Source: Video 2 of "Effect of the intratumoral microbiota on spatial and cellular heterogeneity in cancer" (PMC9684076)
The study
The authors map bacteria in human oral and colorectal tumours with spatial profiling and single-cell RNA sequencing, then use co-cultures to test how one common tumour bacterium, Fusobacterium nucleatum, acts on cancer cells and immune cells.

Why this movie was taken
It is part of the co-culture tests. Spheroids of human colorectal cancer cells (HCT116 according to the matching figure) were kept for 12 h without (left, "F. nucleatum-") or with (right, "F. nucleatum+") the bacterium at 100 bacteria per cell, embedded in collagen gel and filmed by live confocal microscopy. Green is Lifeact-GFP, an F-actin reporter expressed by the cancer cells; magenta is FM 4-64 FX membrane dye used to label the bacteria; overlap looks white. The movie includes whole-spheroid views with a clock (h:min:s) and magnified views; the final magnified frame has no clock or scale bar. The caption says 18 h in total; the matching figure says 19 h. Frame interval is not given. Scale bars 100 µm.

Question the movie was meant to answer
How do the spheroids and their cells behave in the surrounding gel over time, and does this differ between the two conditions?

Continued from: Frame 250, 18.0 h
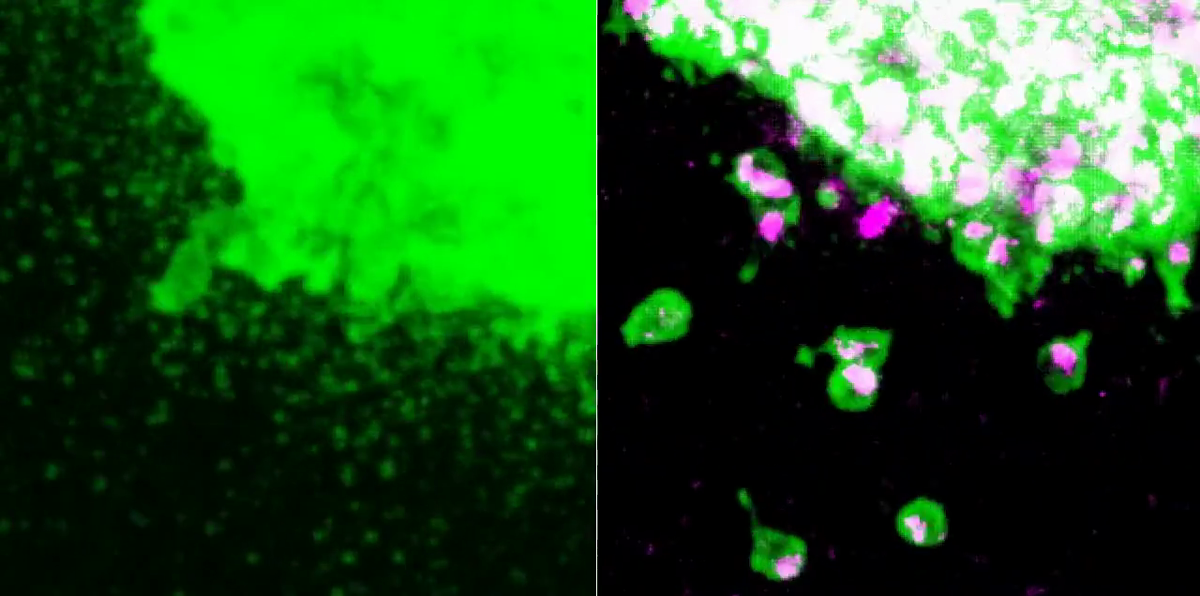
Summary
A spheroid stays whole while cell–cell adhesion outweighs the pull its rim cells exert on collagen through actin protrusions. At 0:00 both HCT116 spheroids were compact with short Lifeact-rich spikes, so probing did not need infection. From about 1–3 h, infected rim cells stretched into the gel. By 6:30, one had a long process and a neighbour had separated. Around 11:30 a leader and follower left together; the leader rounded at 12:30, was two-lobed by 13:00 and became two separate cells by about 16:00, so it probably divided outside the spheroid. By 16:40 roughly ten bodies lay outside, the farthest about 100 µm from the core. These cells reached, gripped, shortened and rounded repeatedly, so escape was easier than sustained travel. Some separated bodies lost Lifeact or fragmented, probably dying.

The uninfected spheroid widened from about 230 to 310 µm by 16:40, with its cells staying joined while spikes extended and retracted; the infected one widened from about 205 to 250 µm. Late magnified views, without a clock, show infected cells reorienting freely and one control cell emerging but apparently still attached. Weakened junctions after infection are a plausible cause, but junctions were not imaged. In other work on HCT116, infection triggers secretion of IL-8 and CXCL1, which promote migration (PMC11079022), so soluble signals could contribute.

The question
The movie answers partly. Behaviour clearly differs between these two spheroids: the uninfected one spreads as a cohesive mass, while the infected one sheds individual cells and small groups, widening less. The 0:00, 6:30 and 16:40 frames show divergence from similar starts; the 18:00–18:20 and final magnified views show detached infected cells still changing shape. The difference is not absolute, since a neighbouring uninfected spheroid budded off one small round body at about 16:10–16:40. The companion movie of mouse colorectal cancer spheroids shows the same contrast in shedding: many cells leave the infected one and only a few leave the control. There, however, the control barely widens and the infected spheroid does, so the extra widening of the control here is not a consistent effect. One main spheroid per condition still cannot establish generality. Nor can the movie separate invasion from passive shedding or death for every body, or show that bacteria inside cells drive escape. Projection and zooming also limit distance and speed measurements.

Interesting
1. A cell that had left the infected spheroid apparently divided there, and its daughters did not stay together. One daughter was joined to the former follower at a single time point, 17:50, then reached toward its sister, came within about 5 µm, and turned away. This could mean lost stable adhesion without a persistent outward cue. Fairly sure of the division, less so of the contact, since projection could mimic it; unsure of the cause. Test: 3D tracking with a nuclear marker and tagged E-cadherin, and fadA or fap2 mutant bacteria.

2. Membrane dye covered about 90% of the infected spheroid at 0:00 but under 60% by 16:40, when it lay in discrete clumps, and escaped cells carried clumps within their Lifeact outline. Dye cover also fell in the infected mouse spheroid. Bacteria may be taken up and carried, or host membrane endocytosed, and dye fading could add to the change. Sure of the pattern, unsure of its content. Test: constitutively fluorescent bacteria, dye-only spheroids, LAMP1 staining and gentamicin protection.

3. Lifeact-positive specks accumulated around the uninfected spheroid but not visibly around the infected one. They may be vesicles or membrane fragments shed during spreading. Low confidence, because the infected panel's background is cut to black while the control's is not, so faint specks could be hidden there. Test: matched acquisition and display settings, CD63 or TSPAN4 labelling, and vesicle counts from both conditions.

